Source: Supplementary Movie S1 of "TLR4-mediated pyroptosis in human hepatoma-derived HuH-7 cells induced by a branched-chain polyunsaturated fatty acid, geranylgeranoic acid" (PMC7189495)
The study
The authors treat HuH-7 cells, a human hepatoma-derived line, with geranylgeranoic acid (GGA), a 20-carbon branched-chain polyunsaturated fatty acid made in the mevalonate pathway, and study how the cells respond and through which signals.

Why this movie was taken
It follows living cells over time after GGA is added, to record their shape and their intracellular calcium together. Cells were loaded beforehand with the calcium dye Fluo-4 AM (green, brighter when calcium in the cell rises). The grey image is differential interference contrast (DIC), which shows cell outlines and surface relief. It is a single field, filmed on a confocal microscope in a chamber unit. According to the matching figure, GGA was 10 µM and filming began immediately after it was added; the medium was probably serum-free DMEM with calcium, though the movie has no detailed caption. The printed clock runs from 0.000 to 15.996 h; about 480 distinct frames suggest roughly 2 min per image. No scale bar is visible. No untreated control is shown.

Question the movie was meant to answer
Do cell shape and intracellular calcium change after GGA is added, and if so, when and how?

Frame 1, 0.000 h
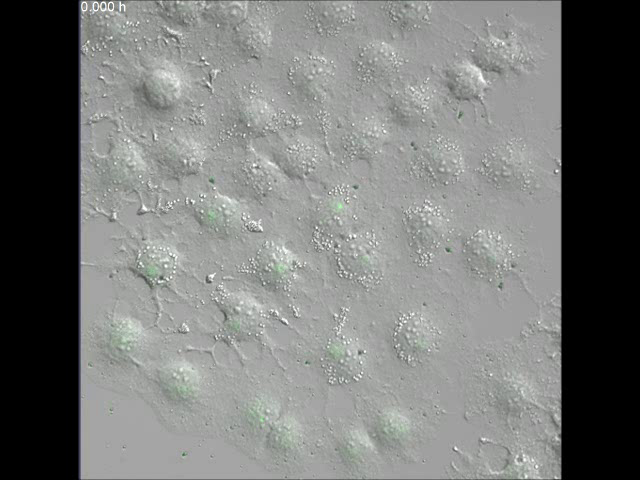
These HuH-7 hepatoma cells form a thinly spread epithelial sheet, with each cell mounded over its nucleus and flattening into a broad lamella held down by actin and adhesions. The refractile granules ringing most nuclei are probably lipid droplets, as expected in a hepatocyte-derived line that stores neutral lipid, although DIC alone cannot separate them from other vesicles.

In resting cells generally, plasma-membrane and ER pumps hold cytosolic calcium near 100 nM, thousands of times below that outside, so ER release or calcium entry can act as a signal. A sustained rise can instead disturb the cytoskeleton, mitochondria and membrane integrity. GGA is a lipid that, in earlier work, provokes ER stress and death in hepatoma cells. The experiment asks whether calcium control and cell shape fail, and in what order.

Just after GGA addition, calcium appears low in most cells: Fluo-4 is faint, somewhat stronger in cells toward the sheet's lower free edge. Those differences, and one bright spot beside a nucleus, may reflect uneven loading or dye trapped in an organelle. Most cells remain flat and attached, but a few are already rounded or carry thin branched processes, probably retraction fibres. This variation is the baseline, too early to credit to GGA.

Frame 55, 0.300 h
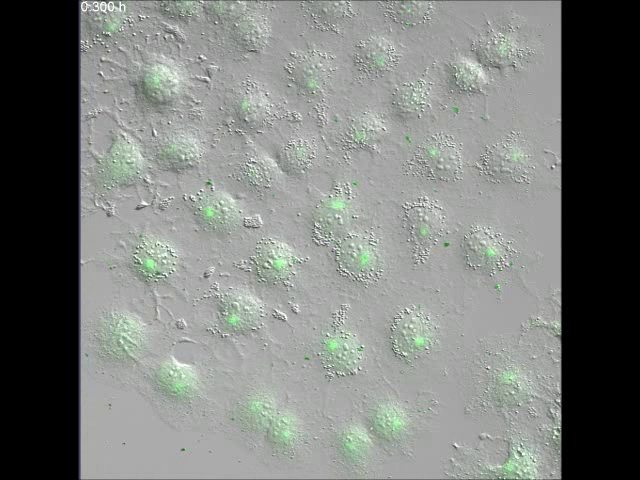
The cells look brighter in Fluo-4 at the end of this interval, but this is weak evidence for a calcium rise. Their signal falls within minutes as the field drifts out of focus, stays dim until about 0.22 h, then jumps across the whole sheet by 0.25 h, just as the granules snap back into focus. Compared with the equally sharp first view, cells are roughly two to three times brighter, yet the few bright extracellular specks gain at least as much. A change in focus or light collection could therefore explain the whole step, although a modest calcium rise beneath it cannot be excluded. No spread from cell to cell is resolved.

The strongest signal sits in one spot beside the nucleus in many cells, so the spot I noted at the start was not a one-cell oddity. It probably marks the Golgi/ER region, through local calcium or dye trapped there.

One cell near the free edge pulls its thin margin back before the brightening, opening a gap under a taut, thickened rim, probably by actomyosin contraction or failed adhesion. Most cells remain attached, and without a control GGA cannot be assigned as the cause.

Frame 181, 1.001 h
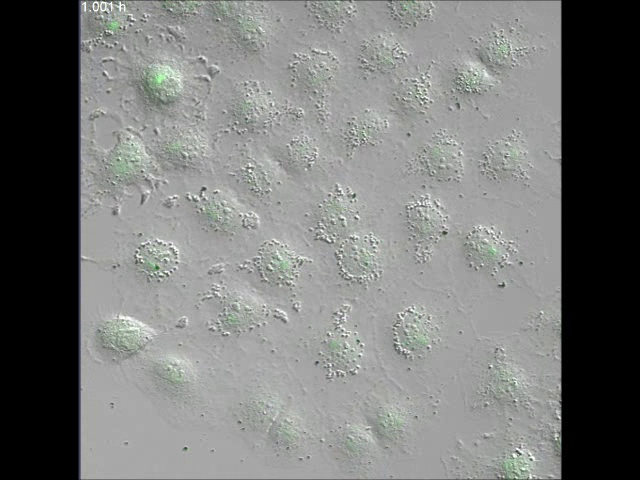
The cells lose Fluo-4 signal steadily through this interval, so no sustained sheet-wide calcium overload develops. Cell signal falls to about 40% of its 0.33 h level by 1.0 h, fastest before 0.7 h near the free edge, and the juxtanuclear spots fade with it. Bright extracellular specks fade at least as far, so bleaching or reduced light collection could account for the decline without any pumping of calcium. One rounded cell with branched processes keeps a strong signal against this trend, perhaps because it clears calcium less well or holds more dye in its thicker body.

The gap near the free edge closes between 0.42 and 0.52 h and its taut rim relaxes, so that retraction was reversible, not lasting adhesion failure. From about 0.65 h its neighbour instead contracts into a compact, sharply outlined body, trailing fine probable retraction fibres, without a clear Fluo-4 surge. Shape and calcium are thus not changing in step, and most cells stay attached.

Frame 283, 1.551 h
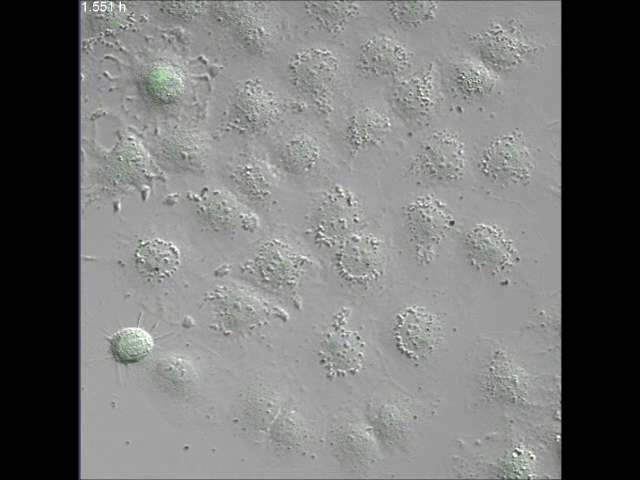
The contracting cell near the free edge completes its rounding, drawing in the pointed side that faced its neighbour by about 1.27 h, then tightening into a nearly spherical body by 1.55 h. Straight, thin fibres radiating from it to the substrate support the earlier reading of retraction fibres: cortical actomyosin probably pulls the body inward while some adhesions hold. The smooth outline without obvious blebs, and neighbours that stay spread, fit mitotic rounding as well as an early GGA response; chromosomes or a later division would be needed to decide.

Fluo-4 stays diffuse and moderate in this cell, with no clear surge as it rounds; its prominence may simply reflect greater thickness. Most other cells lose more of their juxtanuclear signal, and even the bright rounded cell with branched processes dims somewhat while keeping its spot. Calcium clearance, bleaching and dye loss remain possible, but most cells hold their attachment and shape without sustained calcium elevation.

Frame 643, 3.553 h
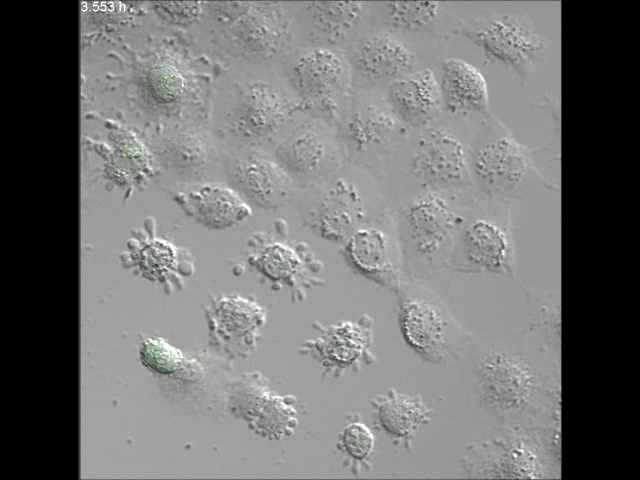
The sheet now breaks apart in its lower half: cells give up their lamellae, shrink toward the nucleus and put out blebs. After a slow start from about 2.2 h, retraction becomes clear at 2.6–2.8 h in cells one row in from the free edge, reaches rim cells at 2.9–3.2 h, and moves into the sheet from about 3.1 h. The outermost cells therefore do not lead, and one rim cell stays spread throughout. By 3.55 h blebbing cells are stranded on bare substrate. Actomyosin tension probably exceeds failing adhesions. The pale, granule-free bulbs suggest cytosol pushing membrane off a weakened cortex; apoptotic contraction and lytic, pyroptosis-like swelling both remain possible. Interior cells stay spread, while some pull taut but do not bleb, perhaps an earlier stage.

Most blebbing cells show no Fluo-4 surge before or during collapse, so a large sustained calcium rise does not visibly precede it, although bleached or leaked dye could hide one. One blebbing cell at the left margin brightens modestly beside its nucleus at 3.55 h, after its shape changes.

The early-rounded cell has not divided in two hours, making my mitotic reading less likely.

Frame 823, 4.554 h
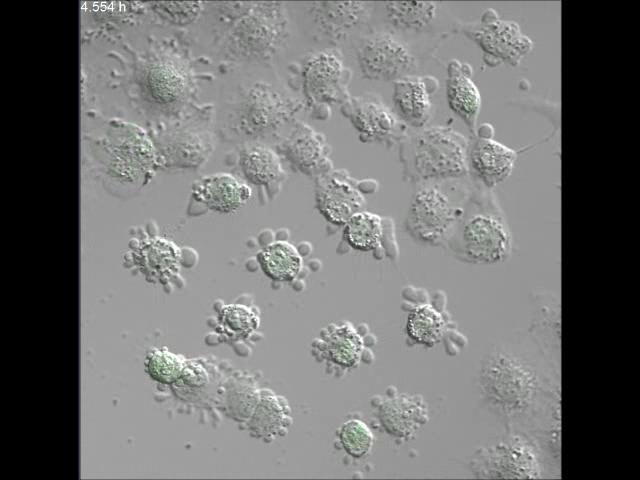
Cell collapse now spreads inward, and calcium rises in several cells that have already blebbed. Interior cells retract and bleb, especially from about 4.2 h, while two joined cells near the free edge part by 3.9 h. Earlier blebs persist, many rounding from fingers into larger bulbs, which suggests cortex that no longer pulls them back rather than brisk apoptotic blebbing, although fast cycles could be missed.

In several collapsed cells, Fluo-4 climbs from about 4.05 h, roughly half an hour or more after blebbing began. The clearest example was already compact, so thickening alone is a poor explanation. These cells evidently still hold responsive dye, which weakens my concern that dye loss hid an earlier surge.

The left-margin cell goes furthest: its juxtanuclear signal intensifies until about 4.44 h, Fluo-4 floods into a ballooning bleb by 4.50 h, and nearly all of it vanishes by 4.55 h, leaving a thin-walled, smooth-edged form. Ballooning thus starts while the dye is still held, and membrane rupture with leakage probably ends it. That favours lytic, pyroptosis-like death, but secondary necrosis remains possible.

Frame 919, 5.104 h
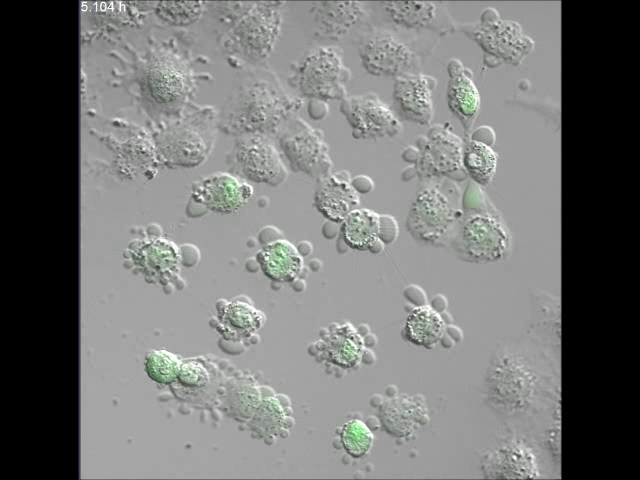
Calcium control now fails steadily in many of the blebbed cells, rather than in a brief spike. Fluo-4 climbs over the whole half hour, most strongly beside or over the nucleus, in cells whose size barely changes, so thickening cannot explain it. ER release, calcium entry through a leaky membrane or failing ATP-driven pumps could each do this. Several blebbed interior cells stay dim, so blebbing does not require a visible rise.

Most blebs stay much dimmer than the cell bodies, and several fingers broaden into fewer, rounder bulbs, as expected if pressure outlasts cortical recoil. One smooth, granule-free compartment at the right of the sheet does brighten from about 4.67 h, probably cytosol pooling under detached membrane. The cell above it withdraws its long process by then, and an adjoining cell blebs by 4.84 h.

The left-margin cell loses its remaining Fluo-4, and its thin envelope disappears, leaving a granular remnant; this strengthens the case for rupture, without identifying the death pathway.

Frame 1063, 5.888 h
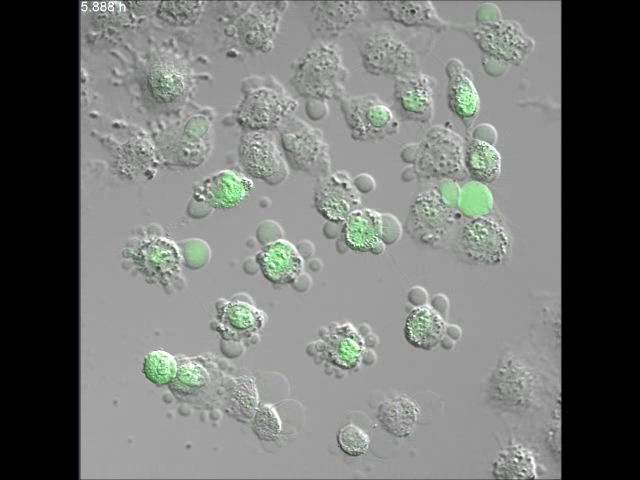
Calcium failure now recruits cells that had blebbed but stayed dim, and the next step, loss of membrane integrity, follows within the interval. Three central and upper cells brighten steadily from about 5.2 to 5.6 h, in one case within a smooth round body that may be its nucleus or a bleb bulging over it; the body first stood out only during collapse at about 4.55 h.

Selected blebs also brighten, which revises my view of them as persistently dim. The upper-right cell lights both large blebs while its body stays dim, so this is not overflow from a bright body; local calcium entry across stretched bleb membrane is possible, perhaps behind a narrow neck. The smooth compartment on the right rounds up and becomes intensely bright.

Near the lower free edge, four cells lose most of their Fluo-4, repeating the left-margin cell's course. Three swell blebs into larger, faint balloons before or during the loss; the compact fourth drops abruptly at about 5.5 h without a conspicuous balloon first, and one forms around it afterwards. Little signal is left by about 5.8 h. Their envelopes persist, suggesting leakage through pores or small tears before complete breakup. That fits pyroptosis-like lysis, but secondary necrosis could look the same.

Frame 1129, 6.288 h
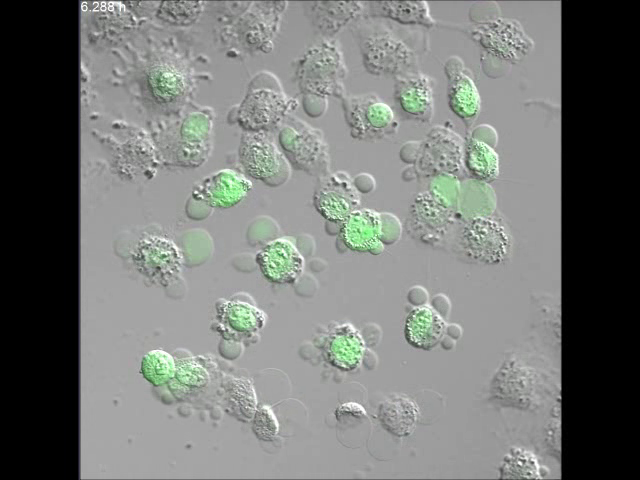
Membrane failure now reaches the cells and blebs that brightened earlier, so the calcium rise precedes leakage in each of them. The smooth compartment on the right loses most of its Fluo-4 from about 6.1 h while keeping its outline, and its neighbour swells but stays bright. The upper-right cell empties both opposite blebs and its faint body nearly together, between about 6.1 and 6.25 h. That shared loss suggests connected cytoplasm, weakening my idea that a narrow neck isolates its blebs.

The left and central blebbed cells inflate their blebs, which turn paler and flatter in DIC, so water entry and protein dilution probably accompany dye loss; calcium recovery alone would not explain this. Near the free edge, one already emptied cell abruptly flips between 6.22 and 6.26 h, from a rounded body to a thin cap between ghost-like balloons. So fast a change is probably a corpse losing its last attachment and tipping edge-on, not gradual condensation.

Other cells are still entering the calcium phase: one lower cell spreads its signal from the nuclear region across its body, and upper-left and central compartments brighten. Death is therefore staggered, still favouring lysis, with secondary necrosis unresolved.

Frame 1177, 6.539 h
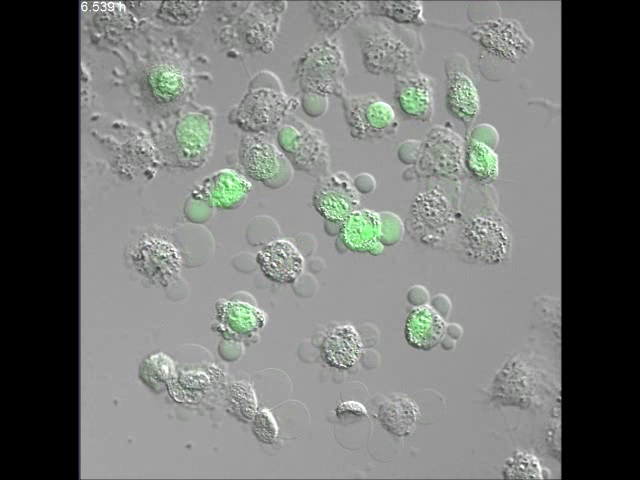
Membrane integrity now fails in high-calcium cells toward the free edge and on the right, and many failures are abrupt: calcium climbed over tens of minutes, but Fluo-4 disappears within minutes. The joined lower-left pair, bright at 6.37 h, is nearly empty by 6.46 h. The lower central cell stays bright until 6.39 h and drops by 6.46 h. The second smooth compartment on the right empties by about 6.5 h, and the elongated cell above it has begun to dim. Equally bright neighbours keep their dye, so bleaching cannot explain this, and the retained ghost outlines favour leakage over calcium recovery.

The central blebbed cell empties more gradually, its body slightly ahead of its upper bleb, so exchange through bleb necks may be partly restricted in some cells. Its blebs barely enlarge, whereas the pair inflates a pale balloon, so visible ballooning does not always accompany leakage. In the pair, the right member shows a sharp oval, probably its nucleus in thinned cytoplasm, while the left member starts to lift out of the focal plane once empty, as expected if its attachments give way.

Farther inside the sheet, an upper-left compartment expands as its signal spreads, and several blebs brighten: these cells are still in the calcium phase. Lysis remains favoured, its pathway unresolved.

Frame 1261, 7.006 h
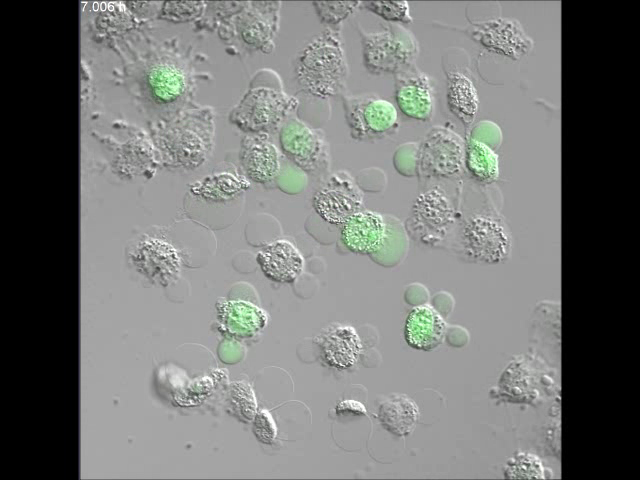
Five more high-calcium cells or compartments lose membrane integrity, and several show blebs filling and ballooning before they leak. The left-centre cell inflates its bleb by 6.62 h while its body stays bright, then both lose most of their Fluo-4 by 6.79 h. The upper-central cell and the upper member of the central pair each brighten a bleb, then lose remaining bleb and body signal between 6.84 and 6.92 h. Water entry probably stretches the membrane until it leaks. The elongated right-hand cell finishes emptying by 6.65 h.

The pair's lower cell keeps its dye despite contact, so each cell fails on its own, without obvious dye exchange. It also gathers its blebs into one large balloon, suggesting weak cortical attachment. The upper-left compartment spreads over its cell until about 6.65 h without losing total signal, then drops within some six minutes. The paling before 6.65 h is therefore spreading and dilution; the leak itself is abrupt.

Upstream stages continue: central and right-hand blebs brighten, a top cell lights a pale bulge, and a right-margin cell begins blebbing after about 6.8 h. An emptied lower-left cell lifts farther out of focus, consistent with lost anchorage. Lytic death remains favoured; its pathway is unresolved.

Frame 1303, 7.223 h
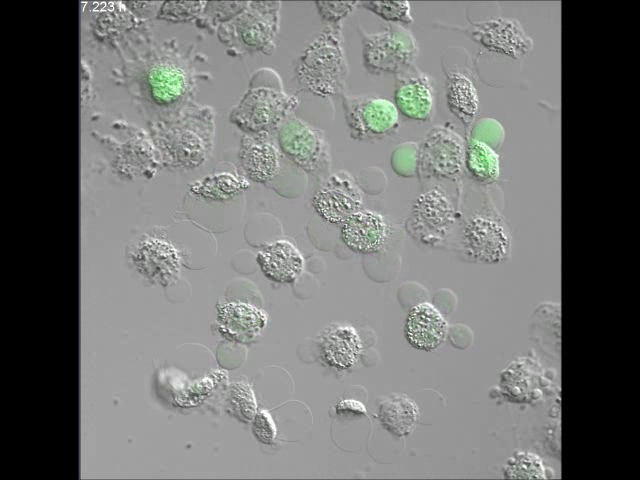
Four more cells pass from high calcium to membrane failure, each on its own schedule. The central pair's lower cell loses most of its Fluo-4 by 7.09 h, body and balloon almost together, while its balloon reshapes into paler lobes. It keeps one small juxtanuclear spot, so some dye is probably held in an organelle or bound there, as I suspected at the start.

The lower-right cell swells and pales its blebs by about 7.09 h while its body stays bright until 7.12 h, then drops by 7.17 h. Water entry probably dilutes the blebs before leakage, with necks slowing exchange. The lower-left cell fades more gradually, suggesting smaller or fewer leaks. The left-centre bleb empties after about 7.09 h as the granular cell beside it dims.

The right-hand blebs instead enlarge and stay bright, one beside a still-dim body, so they remain upstream of leakage. The rounded cell with branched processes also holds its dye: high Fluo-4 signal does not mean immediate lysis.

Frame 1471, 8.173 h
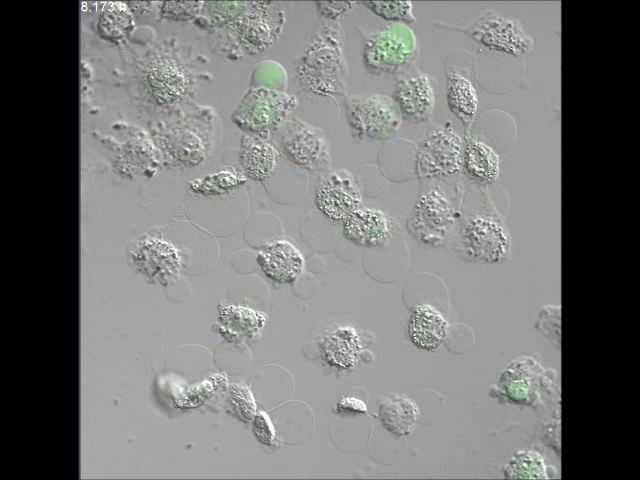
Membrane failure now reaches most of the remaining high-calcium cells, even the one that had held out longest. The rounded cell with branched processes fills a dye-bright bleb beside it from about 7.25 h and swells slightly, then loses most of its Fluo-4 within a few minutes around 7.35 h. Its processes stay intact and no large balloon forms, so leakage needs only modest swelling.

On the right, one cell and its bleb empty together between 7.56 and 7.71 h. The neighbour's bleb enlarges and pales over the same period, then fades, although its body never became strongly bright. The two bright upper-central compartments swell into contact by 7.56 h, pale slightly as they enlarge, and dim together mainly from about 7.8 to 8.1 h, probably through dilution followed by slower leakage; synchrony alone does not show that they exchange dye. The lower-right cell's two upper blebs become one balloon by 8.01 h, consistent with membrane poorly held by cortex.

Elsewhere the calcium phase continues: the top cell's signal spreads, an upper bleb brightens from about 7.8 h, and the right-margin cell fills a small round compartment, which had appeared as a bead on the cell while it blebbed and has grown since. A bleb over the cell fits that better than a nucleus. Lysis remains favoured, its pathway unresolved.

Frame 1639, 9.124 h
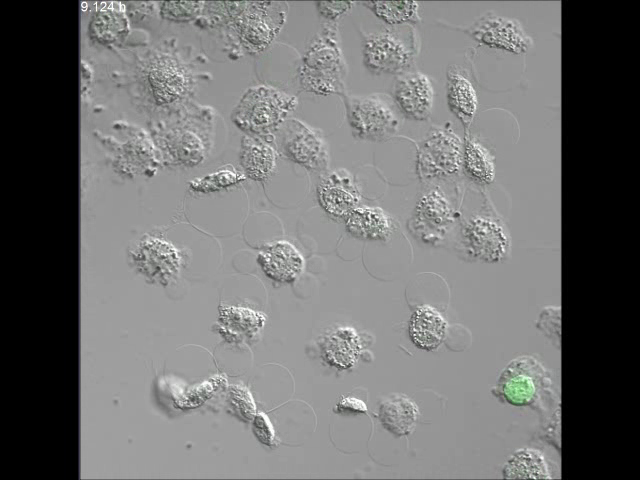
Membrane failure now clears almost all the remaining high-calcium cells, leaving one bright holdout. The upper-central cell's bleb enlarges while staying bright until 8.47 h, then bleb and body lose most of their Fluo-4 together by 8.64 h. The bleb keeps expanding into a barely visible balloon, so water probably still enters after the dye leaks out, as expected if small pores or tears pass dye and ions while large proteins remain trapped. The brighter cell near the top dims its bleb by 8.47 h, slightly ahead of its body. Two top-edge cells and the bottom-right cell fade later, losing most of their signal by about 9.1 h, while another cell at the top edge is still gaining a weak signal.

The right-margin cell also builds its signal throughout, in a sharply bounded round compartment that widens by about half while the surrounding cytoplasm stays dim. A bleb or other compartment inflating with calcium-rich fluid fits this growth better than a nucleus, although dye accumulation could contribute. Emptied cells mostly keep their ghost outlines: fragmentation does not follow promptly, still favouring lysis without identifying its pathway.

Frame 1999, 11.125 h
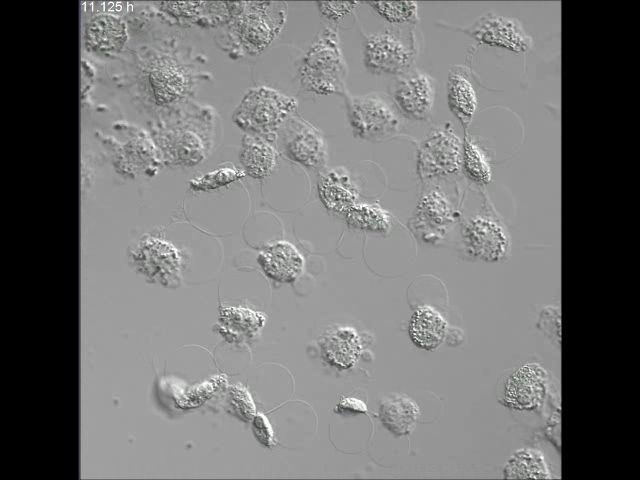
The last cells still carrying Fluo-4 signal now go dark one by one, leaving essentially no responsive cell in view. The right-margin cell loses most of its compact signal within minutes at about 9.3 h, so that dye was not permanently bound; the membrane around the swelling compartment probably failed. Its granular body then looks more compact, with only a faint thin envelope around it.

It was not the only cell still in the calcium phase. One top-edge cell builds a weak signal that disappears abruptly at about 10.0 h. The upper-left corner cell brightens slowly from about 9.2 h and spreads its signal over a pale bulge until 10.54 h, then loses nearly all of it by 10.63 h as its pale side bleb fades from view. Even these late cells thus repeat the slow rise and sudden loss; their weaker peaks may mean less remaining dye or a smaller calcium rise.

Ghost balloons mostly persist and a few still widen, but the lower-right cell's side bleb shrinks and becomes grainier, probably as its membrane deflates and its contents condense. The remains stay largely in place rather than fragmenting into apoptotic bodies, which still favours lysis; without a pathway marker, secondary necrosis stays open.

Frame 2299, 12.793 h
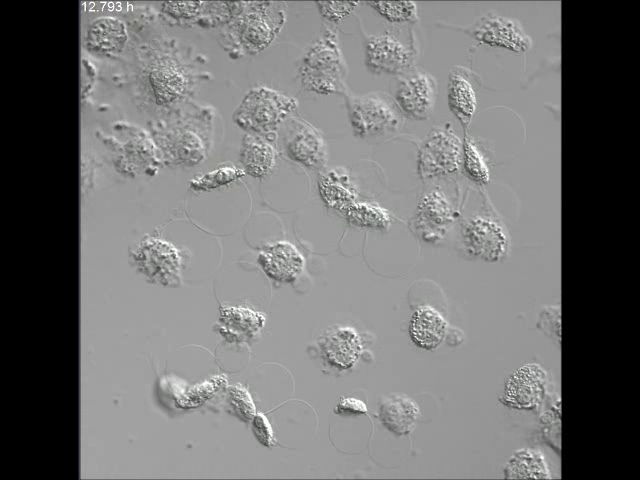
These cells have reached a nearly stable end state: they look dead and inert, with no visible motility, renewed blebbing or recovery of Fluo-4 signal over about 1.7 h. Their granular bodies keep nearly the same shape and internal pattern, so organelle transport and contraction have probably stopped and the contents set into an immobile, coagulated mass. The continued darkness does not mean calcium has returned to resting levels. In leaky cells it probably matches the medium, with too little dye left to report it.

Most ghost balloons persist as thin envelopes, with only slight drift, widening or fading. The forces that inflated them have probably nearly balanced, as expected once water and small solutes equilibrate. The balloon above the rounded lower-right cell differs: it sinks by about a sixth of its height and its outline softens, probably as a leaky envelope slowly deflates. Remnant adhesions and thin strands still hold bodies in place. The lack of late fragmentation still favours lysis, although secondary necrosis could leave similar corpses.

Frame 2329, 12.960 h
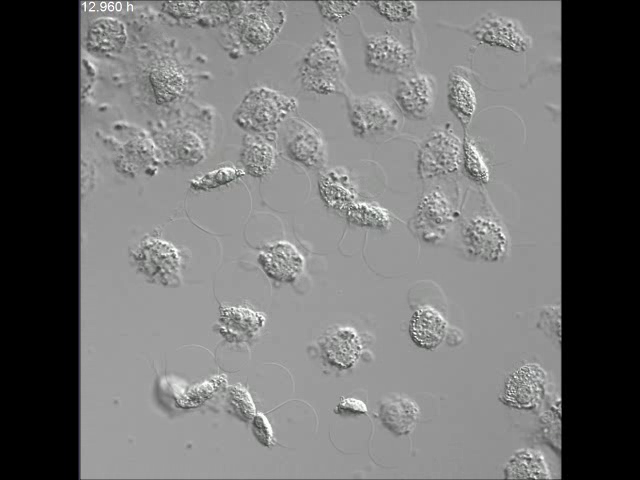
The dead cells do not change visibly over these ten minutes: the granular bodies keep their shape and internal pattern, no cell blebs or respreads, and Fluo-4 stays dark. The interval is too short to add much, but it fits the inert end state described before. Ghost balloons stay in place at about the same size, and the slight weakening of some outlines is too small to count as further rupture. Envelopes this thin probably persist passively, because leakage has removed most of the osmotic difference that inflated them and no working cortex remains to pull them back.

Stillness alone cannot show when each cell died, and it adds nothing to the choice between pyroptosis-like lysis and secondary necrosis. That depends on the earlier order of blebbing, calcium rise and dye loss, together with a pathway marker this movie lacks.

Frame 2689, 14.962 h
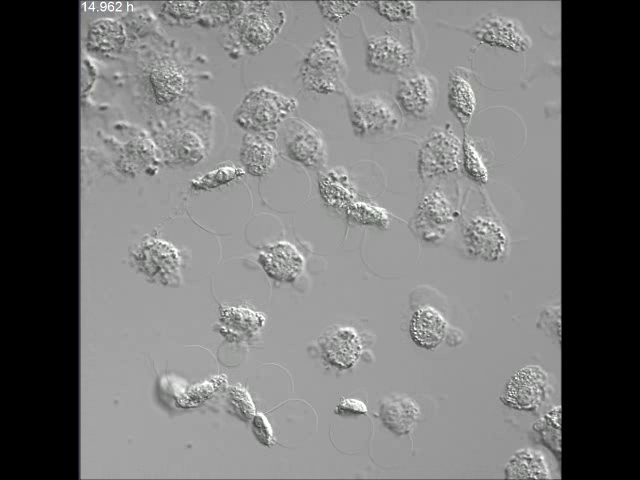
Nearly all the cells stay inert over these two hours: their granular bodies keep the same shape and internal pattern, and Fluo-4 shows no recovery. The main exception is a cell at the lower right margin. From about 13.6 h it gradually draws together, and by 14.96 h it is a sharper, more compact body. Failing adhesions probably let a stiffened corpse peel up and fold under residual tension. Its lack of a Fluo-4 signal argues against a fresh calcium phase, but a cell dying late with little dye left cannot be excluded, and part of it lies outside the field.

A few ghost balloons slowly deteriorate. The one above the rounded lower-right cell loses about a quarter of its height and contrast, and a small one just above the lower-left chain shrinks by roughly a sixth in width, probably through slow deflation of leaky membrane. Most others persist, so the envelopes decay far more slowly than they formed. None of this separates pyroptosis-like lysis from secondary necrosis.

